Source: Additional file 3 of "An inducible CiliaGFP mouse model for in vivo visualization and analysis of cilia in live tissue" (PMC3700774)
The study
The authors made a mouse in which Cre recombinase switches on a cilium-localised receptor fused to GFP (Sstr3::GFP, from the ROSA26 locus), and test whether it lets cilia be seen in fixed tissue, fresh tissue and living animals.

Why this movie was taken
It is one of several recordings of kidney cilia in the living animal. An adult EIIa Cre; CiliaGFP mouse (8 to 16 weeks) was anaesthetised (tribromoethanol, then isoflurane), and one kidney was drawn out through a dorsal incision and laid on a coverslip in PBS at 37°C. Green is Sstr3::GFP, which marks cilia; EIIa Cre acts in a mosaic way, so some cilia may be unlabelled. The text places the imaged cilia in proximal tubules of the cortex. Single panel, one colour, no printed clock or scale bar. Captured at a high frame rate and shown at 26 frames per second; the exact capture interval is not stated for this file, and the file contains many repeated frames.

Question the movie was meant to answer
How are primary cilia positioned inside kidney tubules of a live mouse, and does their position change over time?

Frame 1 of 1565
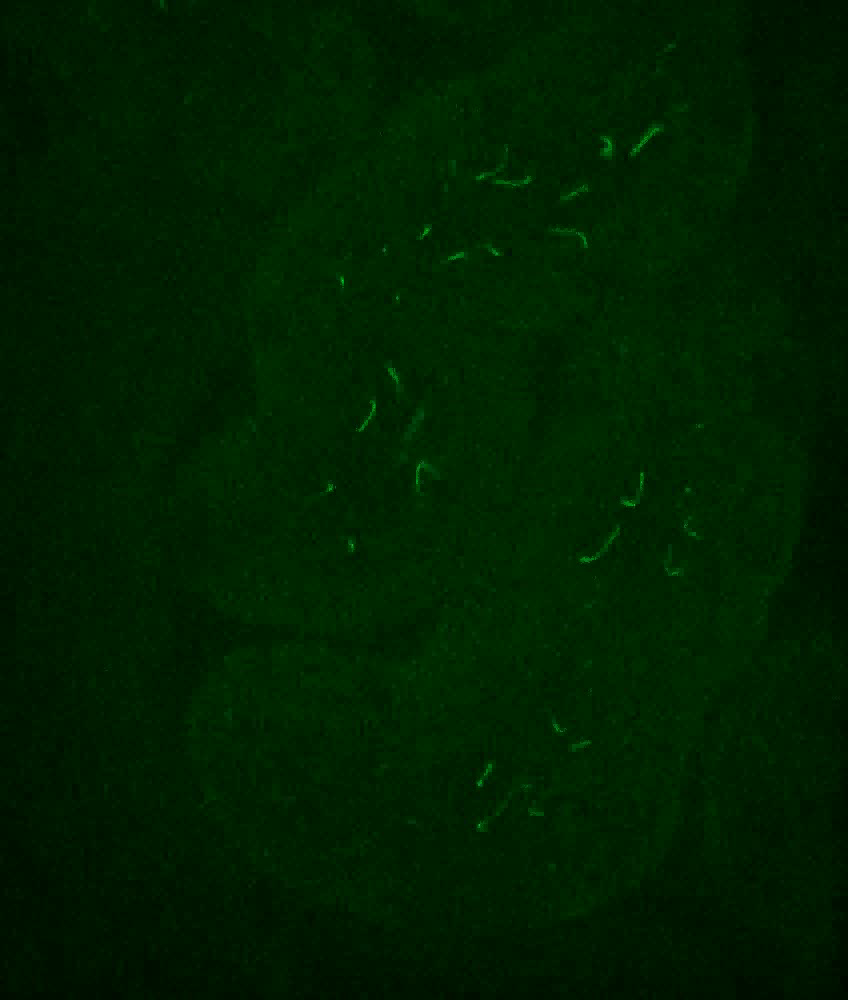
The epithelium of a kidney tubule is on view here, probably a convoluted proximal segment that folds back on itself, since its faint background glow outlines broad, curved limbs with a cleft between two of them. Each epithelial cell typically carries one primary cilium, a microtubule axoneme anchored by a basal body at the apical surface and projecting into the lumen where filtrate flows. These cilia lack the machinery for active beating, so movement would be expected to come from fluid or tissue motion; other work, mostly in cultured cells, links their bending to calcium signalling, though that role is debated. Sstr3::GFP is a receptor that concentrates in the ciliary membrane, so it traces the cilium while the cell body stays dim.

At this moment the labelled cilia lie well inside the tubule's outer edge, as expected if they occupy the lumen beyond a wall of unlabelled cytoplasm. Many are bent into hooks or L-shapes, and neighbours point in different directions. The bends fit flexible shafts deflected by flow, but could also be resting curvature or confinement. Point-like signals are probably cilia seen end-on or cut by the optical section, and mosaic Cre may leave others unlabelled. Later frames will test whether the shafts hold these postures or sway about their bases.

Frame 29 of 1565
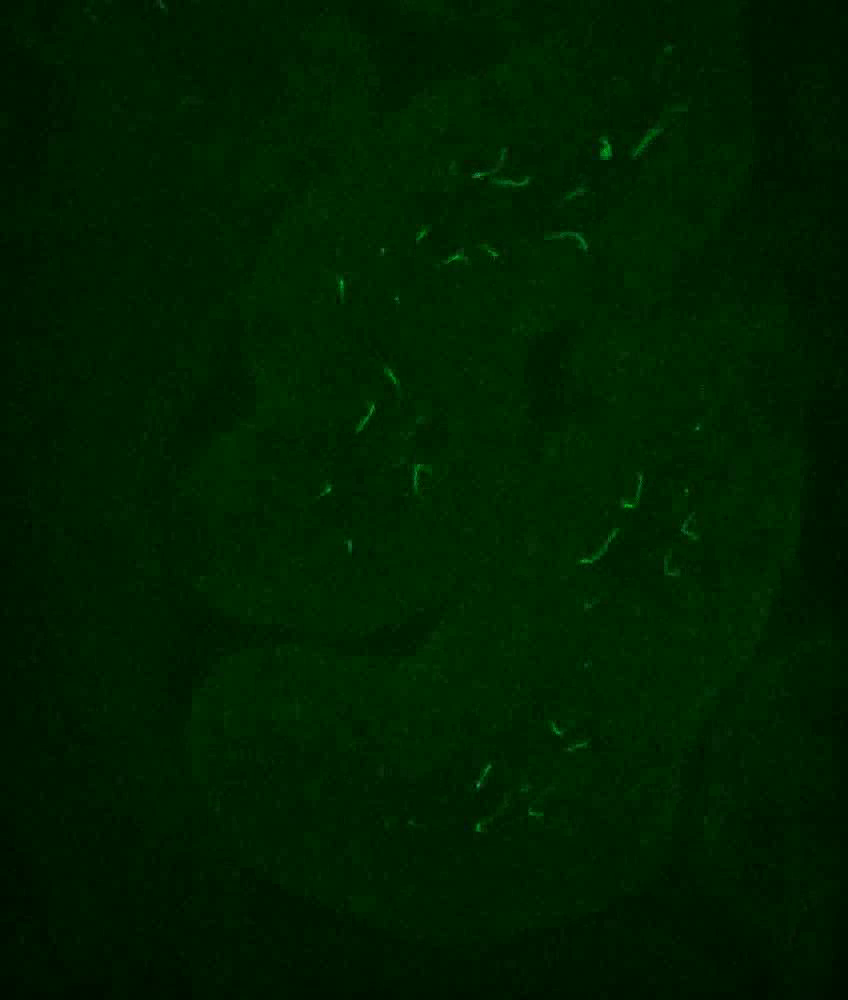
The tubule's cilia rock together in small, regular swings while their anchoring sites stay put. In the upper limb, the bent cilium holds its downturned end still as its long arm lifts and settles about every six frames, roughly four times per second of playback. In the middle limb, a faint shaft tends to clear as that arm lifts and dim as it settles. Kidney primary cilia lack the motors for beating, so a rhythm shared between limbs probably comes from outside them, most likely filtrate pulsing with the heart. The true rate depends on the unstated capture interval.

The average postures barely change. Most cilia keep their bends, the hooked cilia beyond the dark gap keep theirs, and no labelled cilium swings over to the opposite direction. That fits flexible shafts leaning under a steady flow with a small pulse added, although resting curvature could also set the average shape. The faint shaft's repeated dimming fits a tilt or a slight change of depth, and gives no reason to think the cilium was resorbed or shed.

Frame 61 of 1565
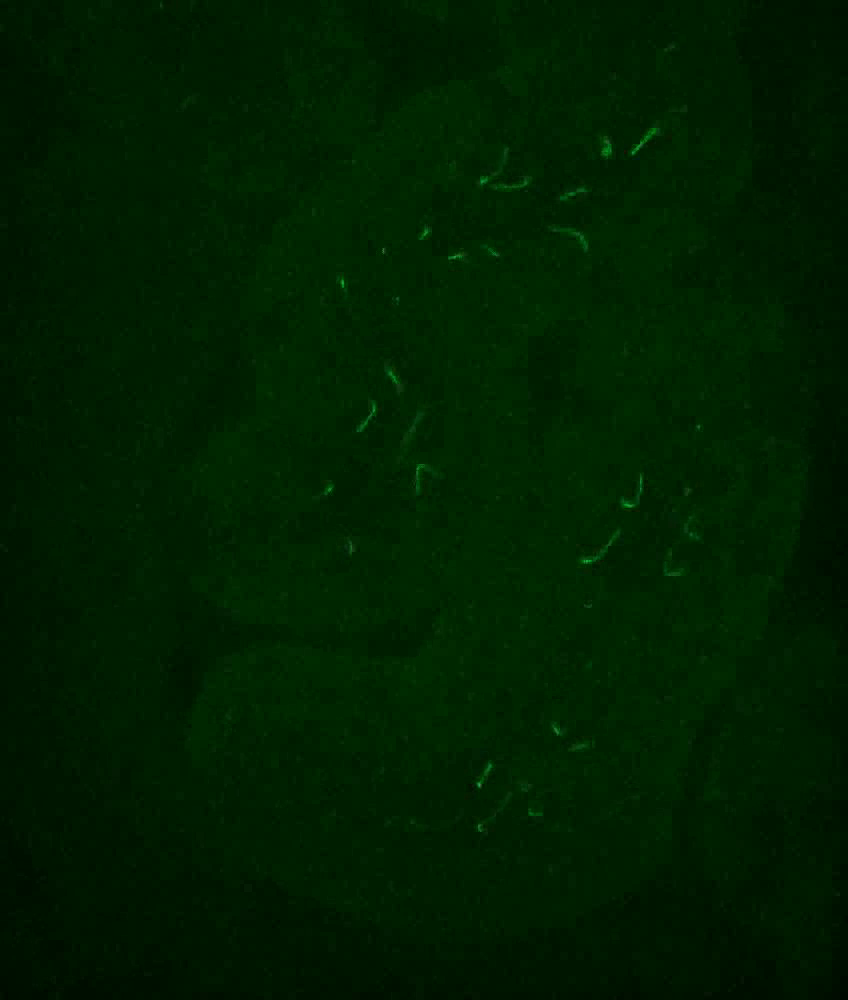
The rocking continues with slightly wider swings, and the faint cilium in the middle limb takes part in it: its shaft clears and dims at the same site and slant, again and again. Regrowing an axoneme would take far longer, so tilting or a small change of depth explains it.

In the upper limb, the bent cilium has a sharp corner when its arm lies flat and a smoother arc when the arm lifts, and the interval ends near a lift, with the faint shaft clear. Shafts on the other side of this lumen move in the opposite sense, so facing cilia approach each other at the same moment. This is what would be expected if flow presses cilia along both walls and they rise into the lumen as it eases. Indeed, kidney cilia in this mouse line have been reported to lie flat along the cell surface in the direction of flow, and to move back and forth together in pulses when the heart slows [PMC3700750]. The tissue itself moves much less than the free arms, so the flexing is real, though flow is not seen here.

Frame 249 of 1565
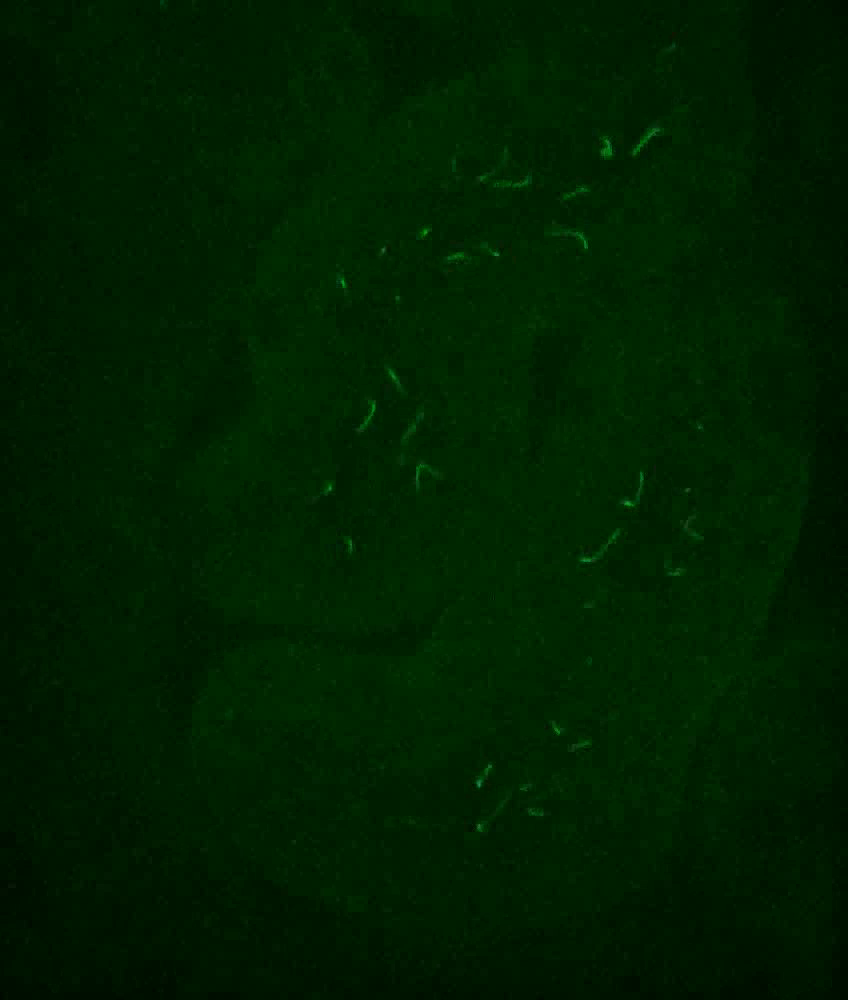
The cilia rock through some thirty more cycles without leaving their sites, which strengthens the case for a steady external drive. The upper limb's bent cilium lifts its arm highest around frame 200, then swings less widely in appearance by the end. Its downturned end stays still throughout, and the hooked cilium and faint shaft of the middle limb change in step with it.

A second, slower rhythm moves the whole tubule. The tissue shifts slightly back and forth about every sixteen frames, probably with breathing. If playback is close to real time, that is about 96 cycles per minute, near the 104 breaths per minute reported for mice under isoflurane [PMC11004241]; the faster rocking would then be about 255 per minute, slow for a mouse heart but possible under deeper anaesthesia. The two rhythms let breathing and pulse be told apart: tissue motion carries all the cilia together, while the faster rhythm swings individual shafts about their bases.

Beyond the dark gap, the large hooked pair and the smaller L-shaped cilium keep their bends, and their small displacements are close to those of the tissue around them. Glances spaced more widely than a beat catch different phases, so apparent slow changes in posture need caution.

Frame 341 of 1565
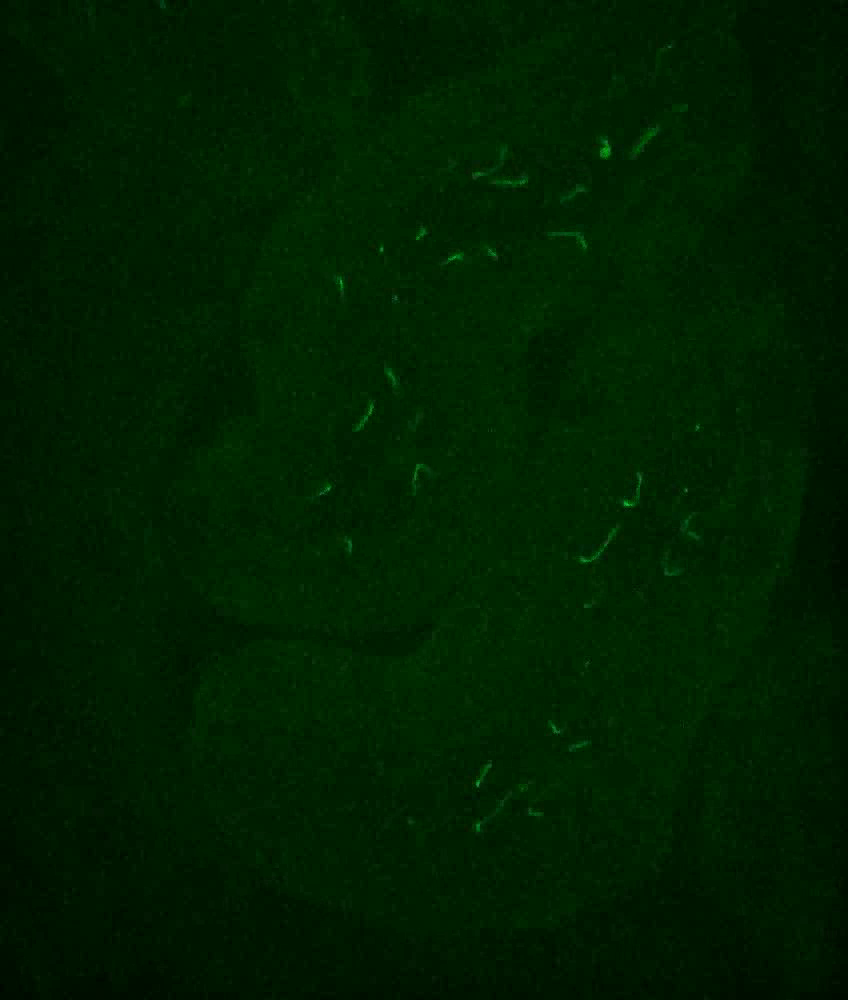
The tubule's cilia go on rocking about their fixed sites, with no lasting change in average posture. The upper limb's bent cilium passes between a flat arm with a corner and a sloping arc about every six frames, and the faint middle-limb shaft brightens with most lifts. Seen at single moments, these phases could pass for cilia appearing, vanishing or stiffening; seen in sequence they are one repeating movement.

The L-shaped cilium near the outer wall of the far limb keeps both arms, faintly, through most of the interval, so nothing suggests shortening or regrowth. The space between the limbs keeps its outline, and the tissue makes only small breathing-like shifts. That favours shafts flexing under a pulsing load in the upper and middle limbs over movement of the whole section through focus. No shaft makes a sustained swing or an active-looking beat with a power and recovery stroke.

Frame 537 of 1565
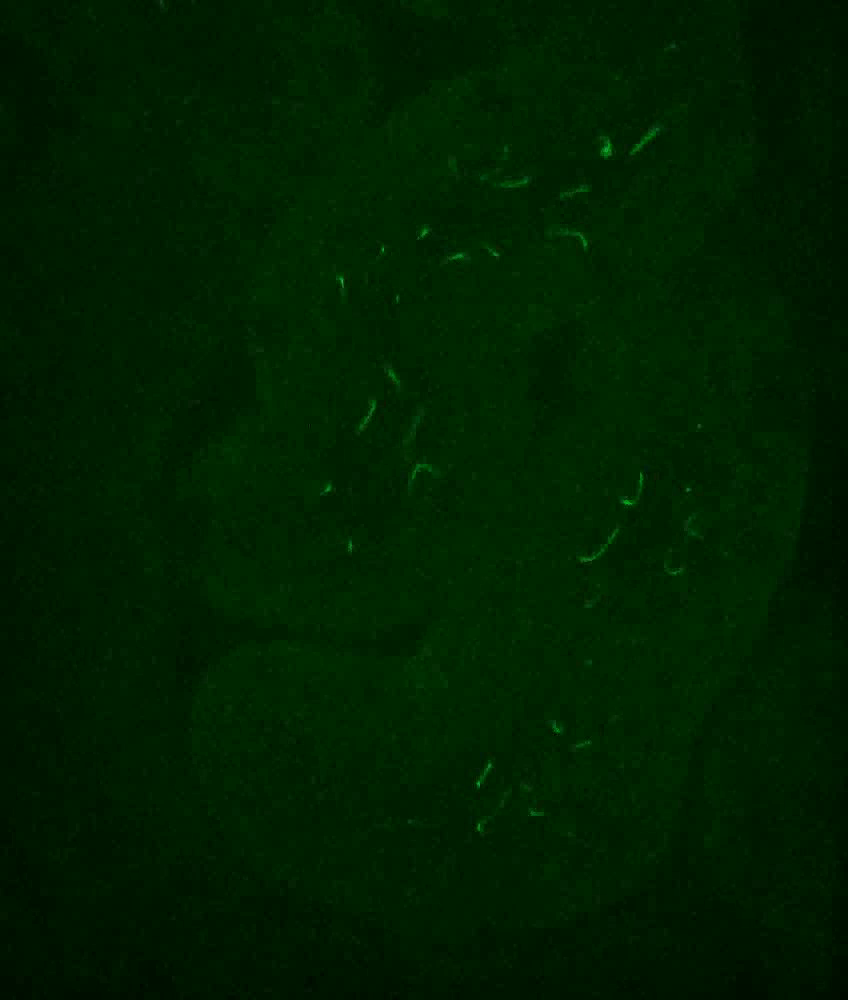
The rocking persists for about thirty more cycles, and one cilium slowly takes up a new average shape. In the middle limb, the hooked cilium broadens into a wider arch from about frame 500 and remains broader at the end, while still flexing with each cycle. A small change in its load, its base angle or its depth could explain this; the neighbouring shafts show no matching lasting change.

The upper limb's bent cilium alternates as before between a flat arm with a corner and a rounded arc, and the faint middle-limb shaft tends to be clear when that arm is lifted and weak when it is flat. Their close timing across two limbs suggests one shared drive, probably pulsing filtrate. The tubule's outline and the cleft between its folds stay much the same, so the rocking does not need the kidney to settle to another depth. No cilium reorients.

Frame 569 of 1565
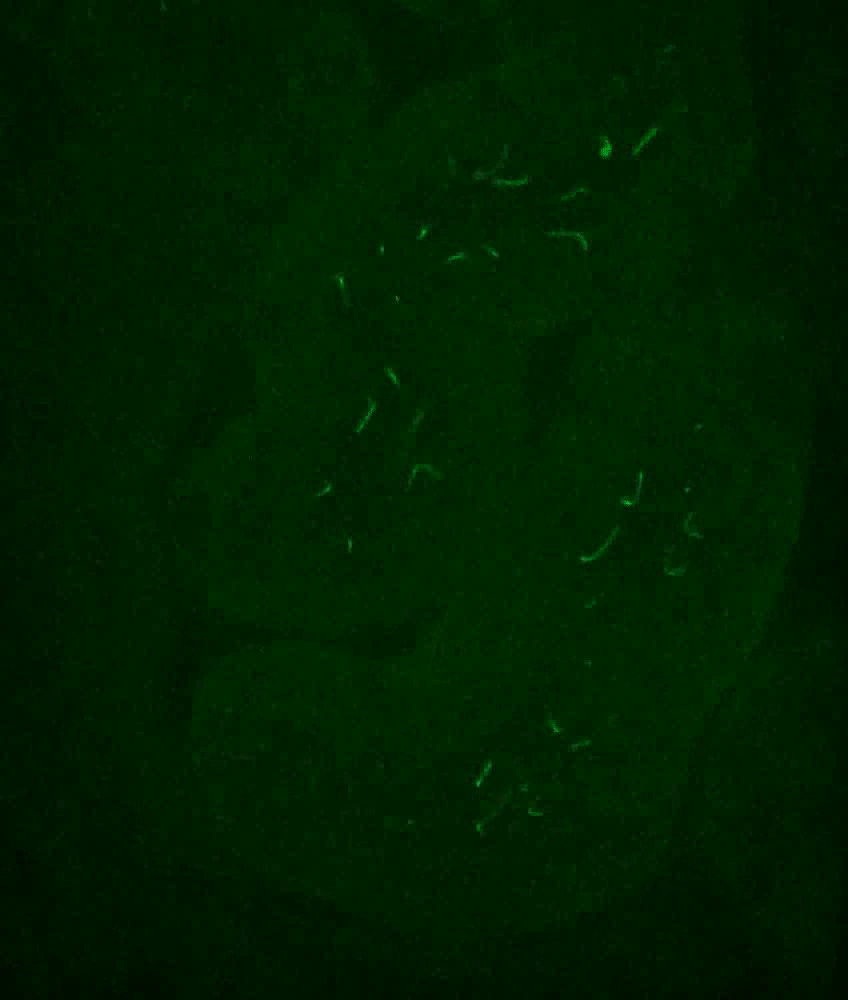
The tubule's cilia keep rocking about the same average postures in this short stretch, so nothing lasting has changed. The upper limb's bent cilium moves between flat and slightly sloping, the faint middle-limb shaft varies around a steady position, and the middle limb's hook keeps the broader arch it recently took up.

The tissue passes through about two of its slower, probably respiratory, shifts. In the far limb, the large hooked pair, the small curved cilium and the L-shaped cilium are carried along by about the same small distance as their surroundings, with little sign of bending of their own. The upper and middle limbs differ, since their free shafts move clearly more than the wall does. The same tubule therefore seems to load its cilia unevenly, through differences in local flow, in the cilia's angle to it, or in shaft stiffness. No shaft beats or reorients.

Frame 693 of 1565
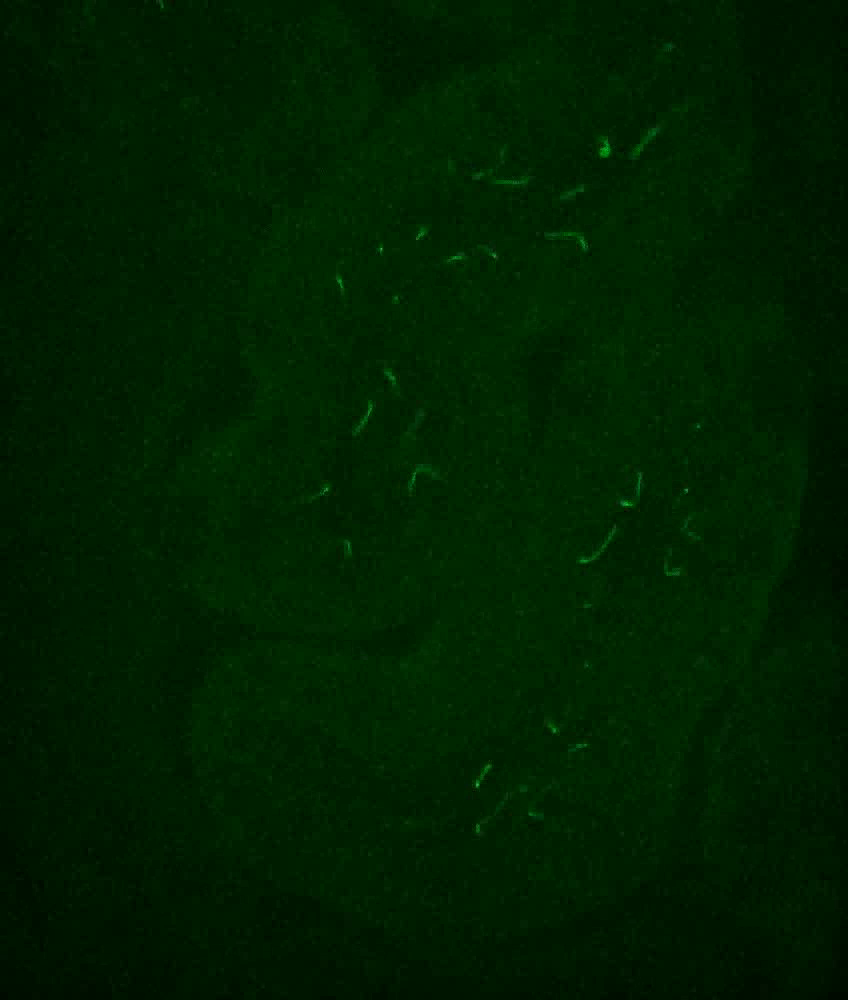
The cilia rock through about twenty cycles, and the swing of the upper limb's bent cilium looks somewhat wider late in the interval, before ending flat with a sharp corner. Each lift of its arm comes with a clearer faint shaft in the middle limb and a flatter hook beside it, and each return reverses these. The timing matches across the two limbs to within a small fraction of a cycle, so one pulse probably reaches both almost together.

Breathing-like shifts still carry the whole tubule back and forth by a small distance, but they are slower than the rocking and do not set its timing. The cleft and the space between the limbs keep their outlines, so movement through focus is not needed to explain the posture changes. The cilia's anchoring sites and average directions hold.

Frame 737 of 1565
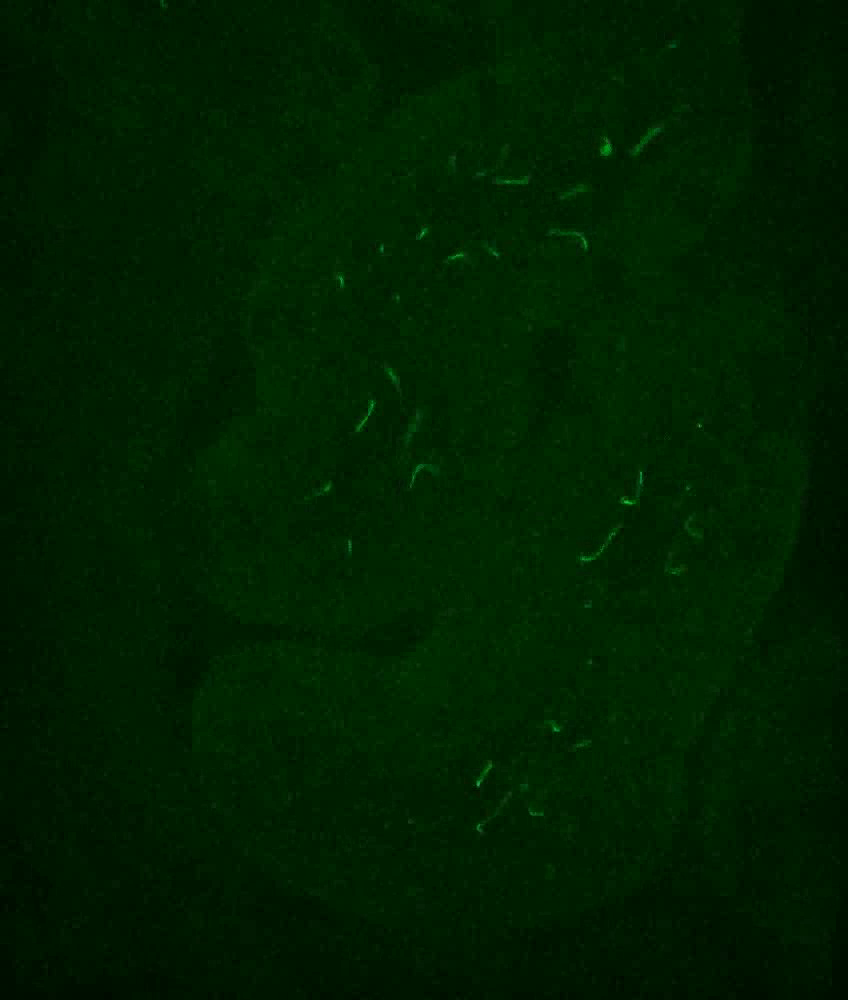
The tubule's cilia pass through about seven more cycles of the same rocking and return to the same average postures, so the drive has neither stopped nor clearly changed. The upper limb's bent cilium alternates between a cornered, flat arm and a rounded arc, and the interval ends between the two. The faint middle-limb shaft again gains and loses clarity with it.

The large hooked pair and most of the far limb's cilia hold their shape and shift only with the tissue. No cilium beats or reorients. A passive, springy shaft pushed by a pulsing load would behave this way, settling to the same place after each push; an actively beating cilium would be expected to sweep with distinct forward and return strokes, which is not seen.

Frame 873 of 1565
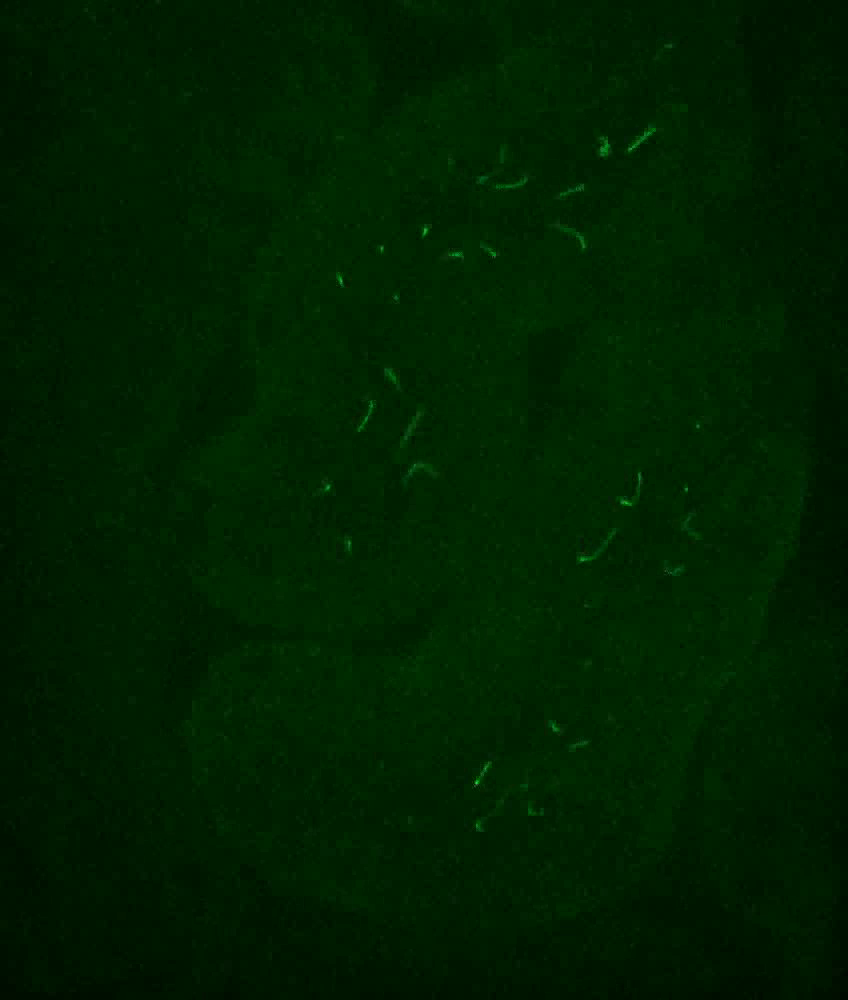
The cilia's rocking becomes clearly stronger in the second half of this interval. From about frame 805 the upper limb's bent cilium lifts its arm higher with each cycle, reaching a steep arc near frame 850, yet drops back to a nearly flat arm in between. With each lift, a straight cilium across the same lumen curves up at one end, the faint middle-limb shaft sharpens, and the hook beside it opens into a broad arch; each return reverses all three. What grows is the size of the swing, around the same fixed sites.

A larger fall in flow between pulses, letting the shafts spring further from the wall, could do this, but flow is not seen. The whole tubule also moves slightly at about the same time, by much less than the arms swing, and the L-shaped cilium near the outer wall shows its long arm more faintly. A small change of depth may account for that cilium, and whatever moved the kidney may also have altered flow. The large hooked pair hardly changes.

